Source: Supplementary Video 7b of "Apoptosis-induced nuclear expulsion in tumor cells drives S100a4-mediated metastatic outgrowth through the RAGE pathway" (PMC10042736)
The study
The authors treat cultured tumour cells with drugs that induce cell death, follow their chromatin by time-lapse imaging, and test what the enzyme Padi4 (which citrullinates histones and depends on calcium) and the caspases have to do with what happens to it.

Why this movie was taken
It is one of four (7a-d) comparing 4T1 mouse mammary tumour cells with or without Padi4 and with or without caspase-3 knockdown. By its letter in the caption, this one is Padi4 wild-type with caspase-3 knockdown; no label in the frames confirms this. The cells are serum-starved and treated with navitoclax, a BCL-2 inhibitor used to induce apoptosis. Green is H2B-GFP, a histone tag that marks chromatin. Single panel, 241 frames. The clock runs from 00:00 to 48:00; its unit is not printed, but hours:minutes is likely (about 12 min per frame). Scale bar 50 µm.

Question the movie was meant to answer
In cells that have Padi4 but reduced caspase-3, does the chromatin change in shape, size or brightness during navitoclax treatment, and if so when and in how many cells?

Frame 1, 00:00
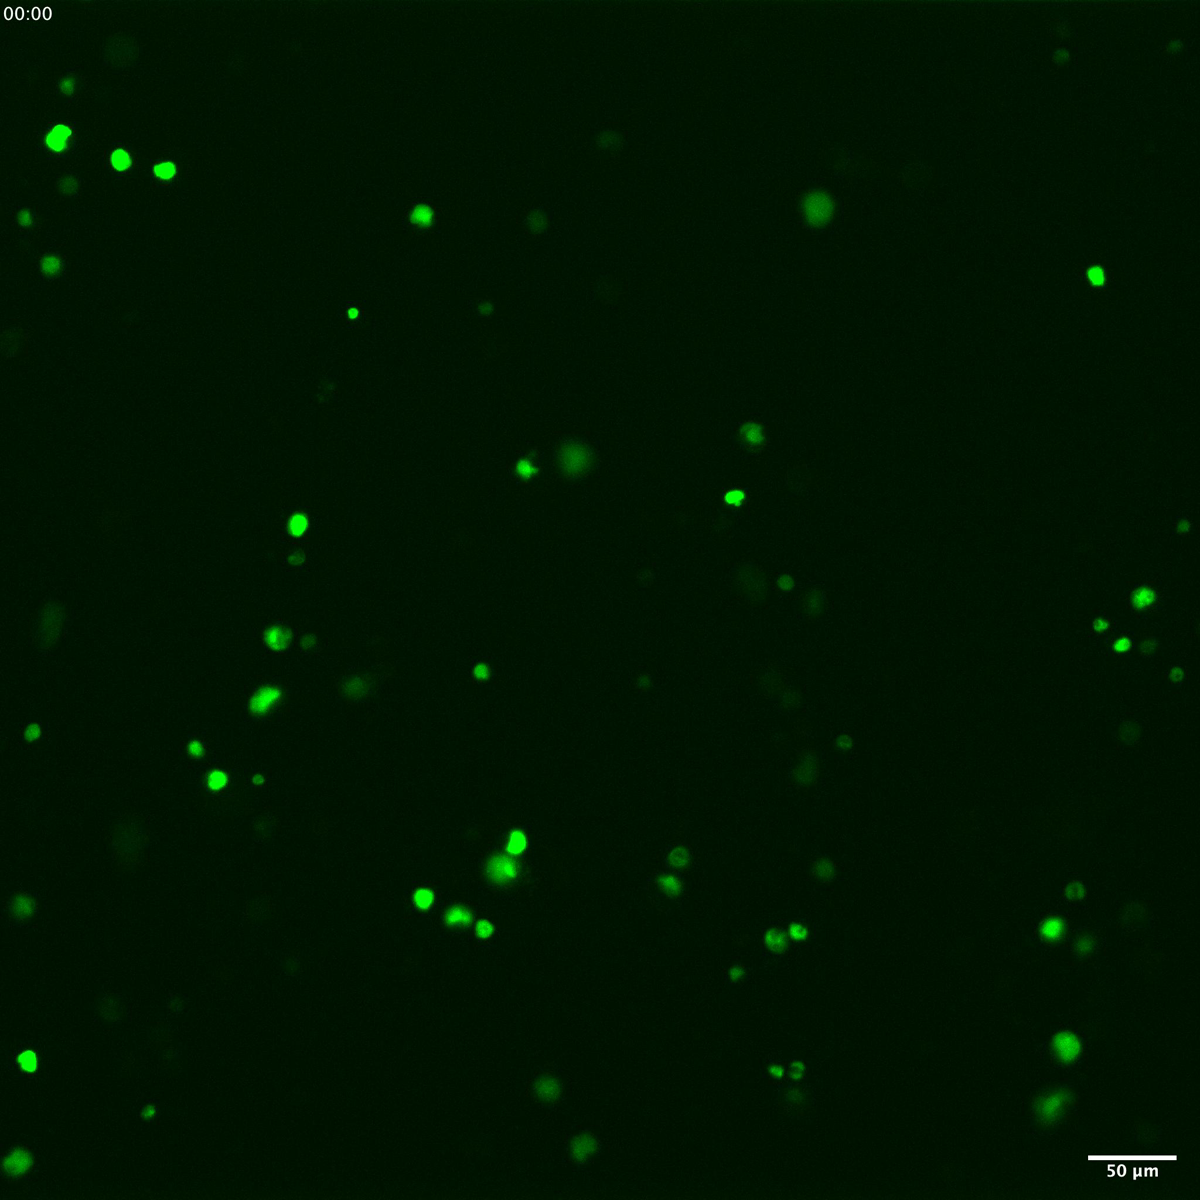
These are 4T1 mammary tumour cells whose nucleosomes carry H2B-GFP, so the signal shows where chromatin is and how densely it is packed; the cytoplasm and plasma membrane are invisible. Navitoclax occupies BCL-2 and BCL-xL, which normally restrain BAX and BAK. Once freed, these permeabilise mitochondria, cytochrome c escapes, and caspase-9 activates caspase-3 and -7. Caspase-3 then normally releases the DNase CAD and helps condense and break up the nucleus. Padi4 can oppose compaction: when calcium rises, it converts histone arginines to citrulline, removing positive charge that helps hold DNA. The experiment probably asks whether Padi4 can still remodel dying chromatin when caspase-3 is reduced, though knockdown may leave some enzyme, and caspase-7 remains.

This opening image says nothing about the cells at drug onset. Apart from its clock it is the same picture as the movie's last frame, and the next image shows many nuclei elsewhere and differently shaped. The mixture seen here, of small dense nuclei, larger soft ones and faint ovals, therefore cannot serve as a baseline. The first usable view of the starting state comes at 00:12.

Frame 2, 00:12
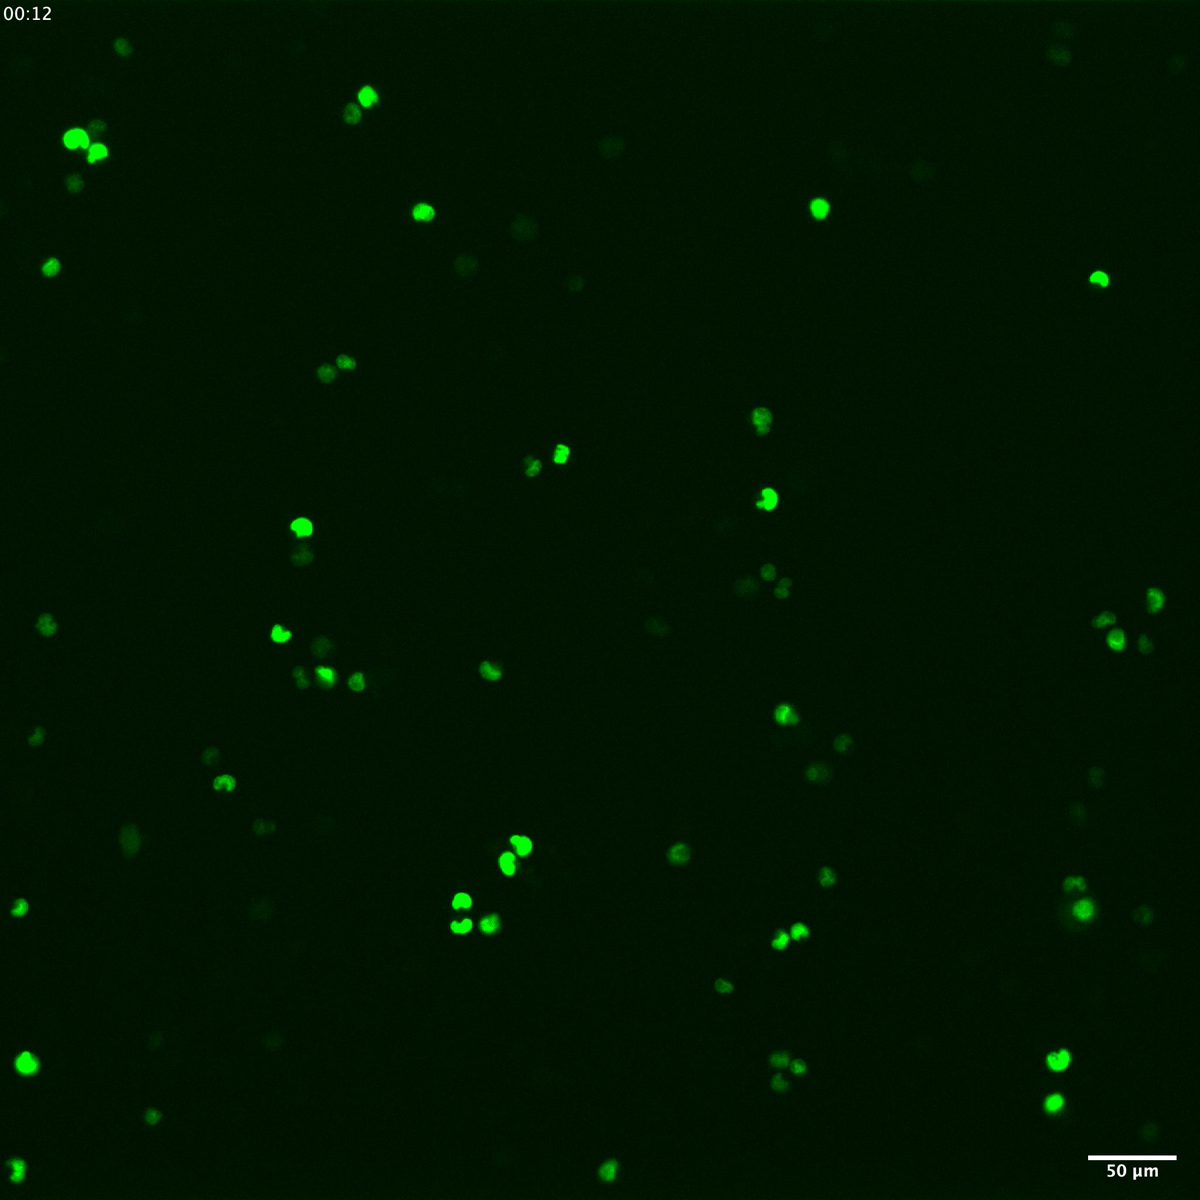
The usable series begins here, with nearly all of these cells holding their chromatin in compact, single nuclei. About 75 nuclei are visible, most of them roughly 10-13 µm wide with crisp edges, and many are indented like beans or horseshoes. Living rounded cells can have such nuclei, so the notches alone do not mean apoptosis, although a crescent could also be early apoptotic chromatin. A later protocol from the same line of work starves, detaches, washes and replates such cells before inducing nuclear expulsion (PMC12317086). If that was done here, it would explain why the cells look round, scattered and loosely attached.

Brightness differs greatly between neighbours of similar size, probably because they carry different amounts of reporter; the brightest are clipped, which hides their texture. One faint oval toward the lower left is already broad, and a hazy glow surrounds one nucleus at lower right. No nucleus is clearly swollen, shed or broken into pieces, so this is the compact state against which any Padi4-dependent change should be judged. Whether the cells move cannot be told from the frame printed 00:00, since that is not an earlier view of them.

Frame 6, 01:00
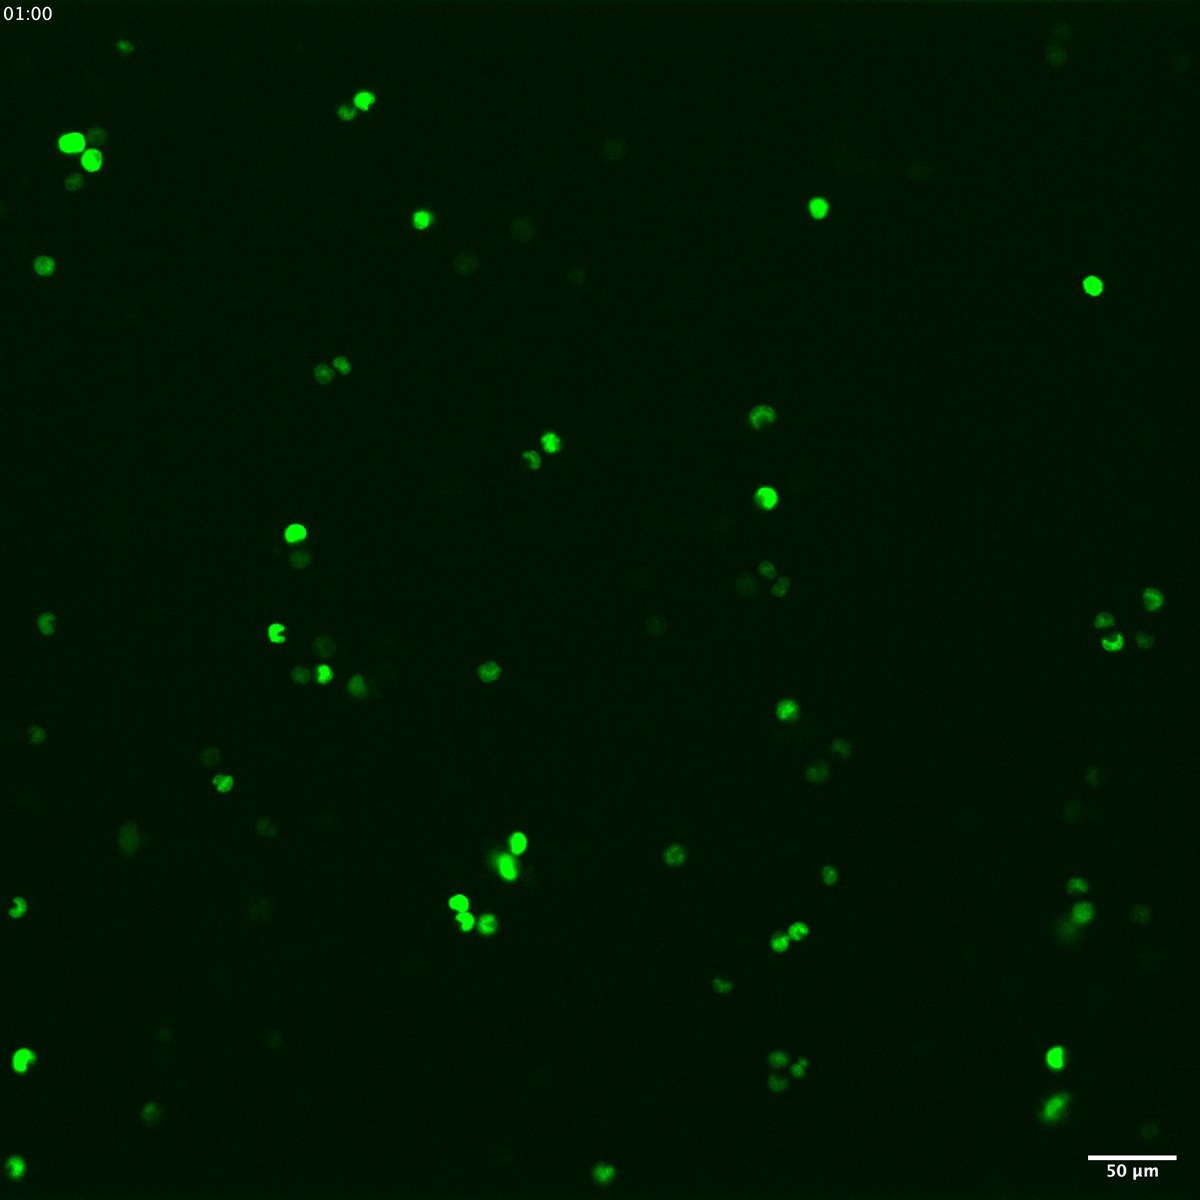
Two or three cells already begin to soften their chromatin, while most keep it in one compact piece and change only its outline. Nuclei mostly stay within a few micrometres of where they were. The isolated bright nucleus at upper right goes from crescent to near-round by 00:36, whereas one in the right-hand cluster goes from nearly round to a horseshoe. Such opposite changes argue against a shared step of apoptotic condensation. Rounded cells are probably turning in place, or their cytoskeleton is reshaping the nucleus; H2B alone cannot separate these.

The lower nucleus of the lower-right pair spreads step by step from 00:24: it becomes an elongated, blurred body about 17 µm wide by 01:00, compared with 13 µm at 00:12. Its peak signal falls by about a third while the total barely changes, so the same H2B-GFP covers more space, by loosening, flattening or defocus. A nucleus in the lower central cluster gains a hazy side, and the right-hand nucleus of the group left of centre widens slightly as it dims. Padi4 acting on calcium entry is one possible cause; no calcium or citrulline is seen. The rest of the population shows no swelling.

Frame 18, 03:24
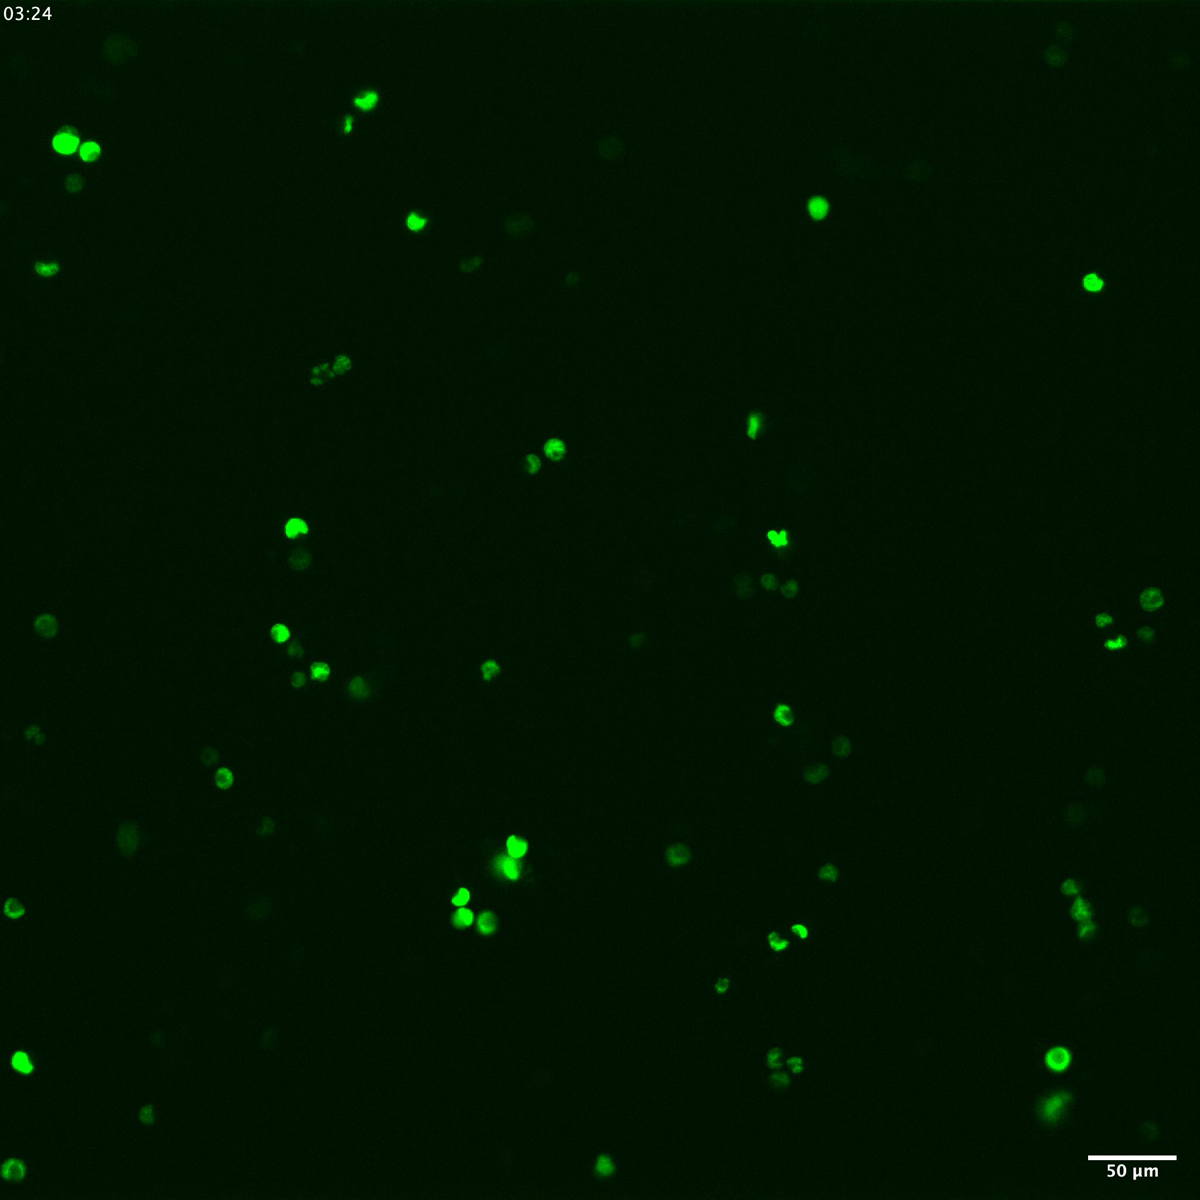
Two cells now break up their nuclei, and one of them goes on to disperse its chromatin. Near the top edge, above the upper-left cluster, a dim nucleus is in several small pieces by 01:24. Between 03:00 and 03:24 the pieces give way to a faint, even disc about 20 µm across. Its total signal falls only about 15%, so H2B-GFP has mostly spread rather than left. Residual caspase-3 or caspase-7 could drive the fragmentation; the sudden spreading would fit failure of nuclear and cell membranes, with Padi4, osmotic swelling or digestion loosening the chromatin. The left member of the dim pair in the upper left follows, going from one rounded body to several pieces from about 03:00.

The blurred lower-right nucleus reaches about 19 µm by 02:12 and then stays put, as a lasting change would. The dimming nucleus left of centre widens from about 14 to over 14.5 µm and loses signal.

Right of centre, a bright notched nucleus shifts about 30 µm around 02:12, becoming smaller and lobed, which squeezing or condensation could produce. The upper lower-right nucleus becomes a hollow ring by 03:00, perhaps a notch turned face-on. There is no population-wide swelling.

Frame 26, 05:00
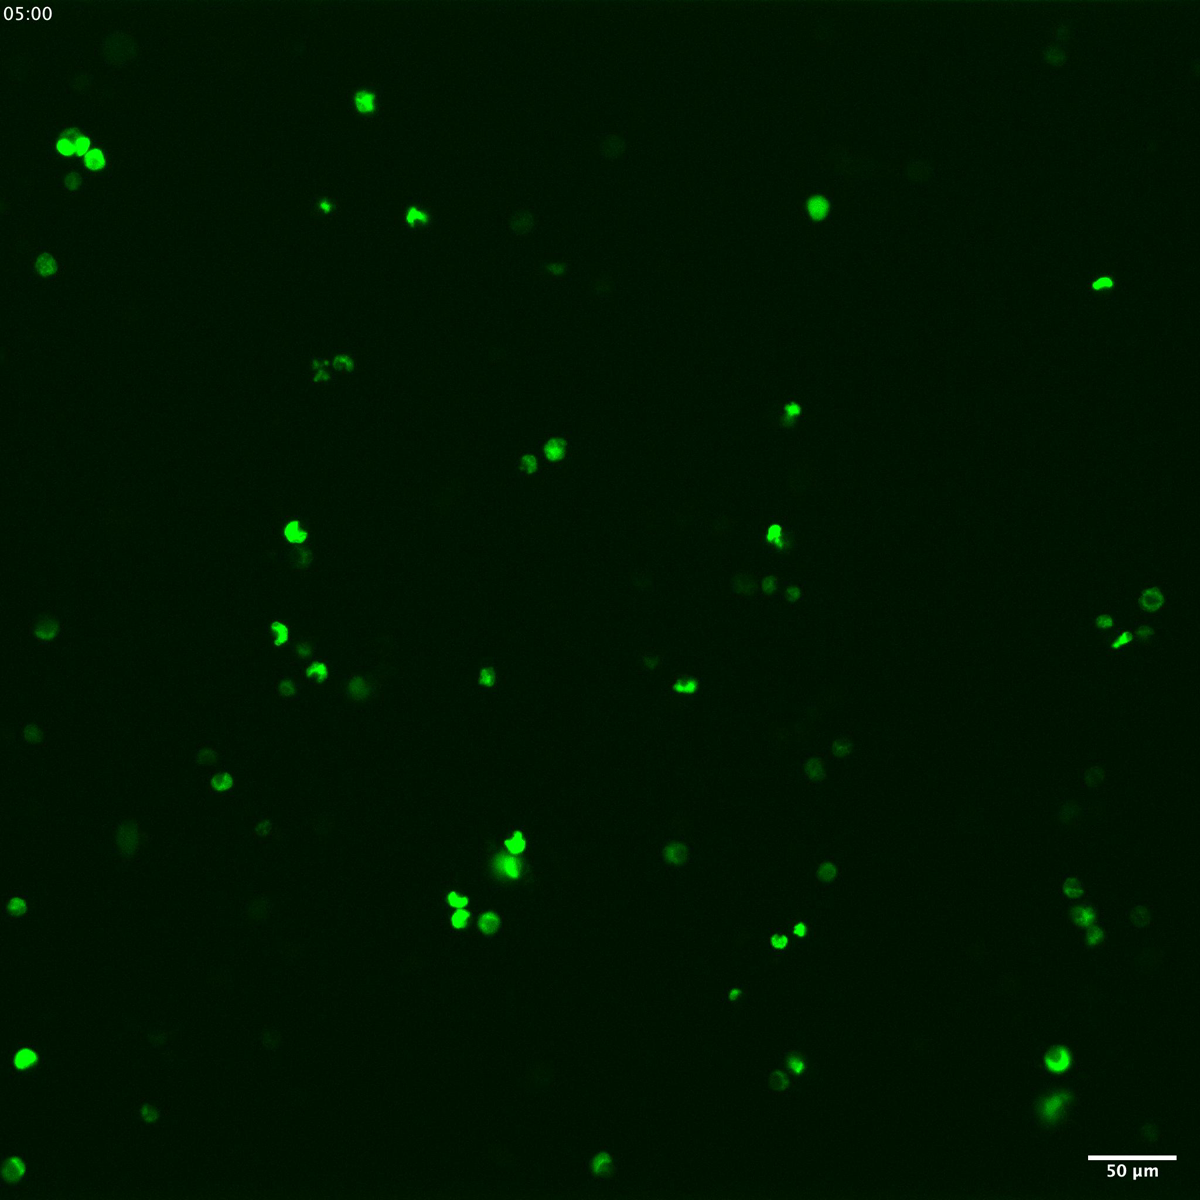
Some of these cells are moving under their own power and reshaping their nuclei as they go, so they are probably still alive. One cell right of centre barely shifts until about 04:00, then travels more than 50 µm toward the middle, around 1 µm per minute at its fastest, its nucleus bending and becoming bilobed. Another, farther up, goes one way, reverses and returns. Their neighbours stay put, which argues against fluid drift; amoeboid contraction is likely, although actin and membrane are unseen. A nucleus that becomes lobed during such movement is therefore probably squeezed rather than condensing.

In the upper-left cluster, a bright nucleus appears lobed at 04:00, rounded by 04:24 and lobed again by 05:00, which fits reversible reshaping or overlap rather than fragmentation. The lower-right ring becomes a crescent, weakening the case for chromatin gathering at the edge. By contrast, the fragmented upper-left nucleus stays in pieces, supporting apoptosis there.

The faint disc near the top edge persists at about 20 µm, and the softened lower-right nucleus stays where it is, so chromatin that has spread does not recover. The isolated bright nucleus nearest the upper-right centre edges from 13 to about 14 µm, a first hint of slow widening.

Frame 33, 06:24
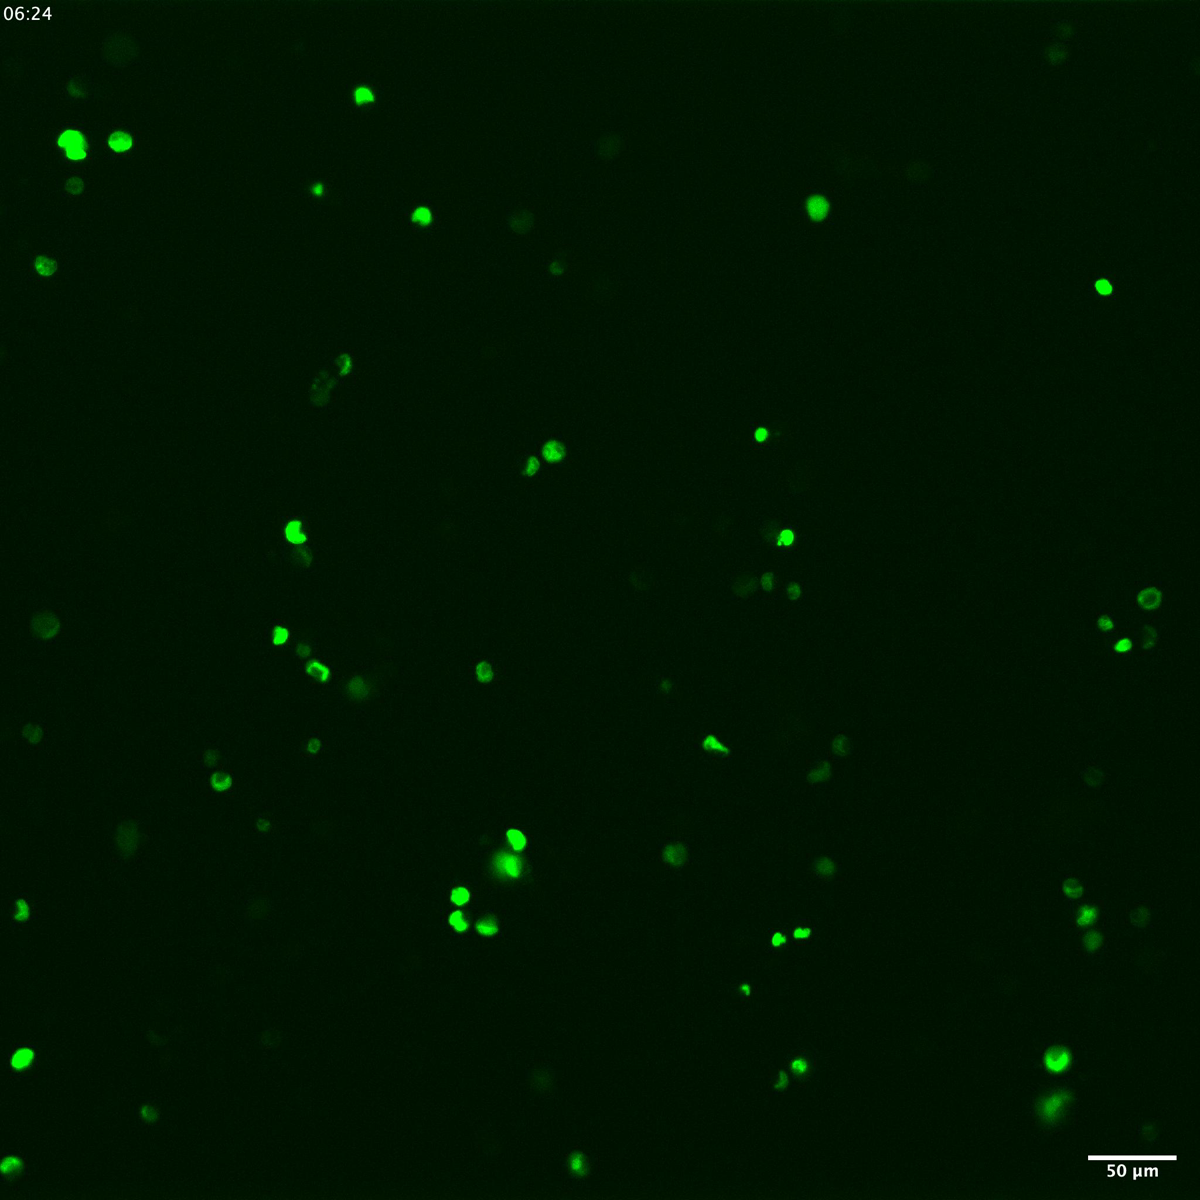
The fragmented nucleus in the upper left has probably gone from condensed apoptotic pieces to loosened, dispersed chromatin. Its pieces stay distinct through 06:12, then by 06:24 they give way to a dim, mottled oval about 13 by 21 µm, larger than the former cluster. The total signal is unchanged across this step, so H2B-GFP has spread over a larger area rather than been lost, and the neighbour stays sharp, which makes a general focus change unlikely. It repeats what the dim cell near the top edge did three hours earlier: fragmentation first, abrupt dispersal later. One possibility is that the dying cell's membrane failed, letting in calcium that activates Padi4, whose citrullination loosens histone-DNA contacts; osmotic swelling or nuclease digestion could do much the same, and neither calcium nor citrulline is seen here.

The isolated bright nucleus toward the upper right widens in a different way, smoothly and without fragmenting, to about 15 µm as its peak dims and its total holds.

Elsewhere cells keep crawling: the central traveller covers about 35 µm with a stretched, wedge-shaped nucleus, and a bright cell in the upper-left cluster moves around its neighbours and separates. Most chromatin stays compact, so the change is not population-wide.

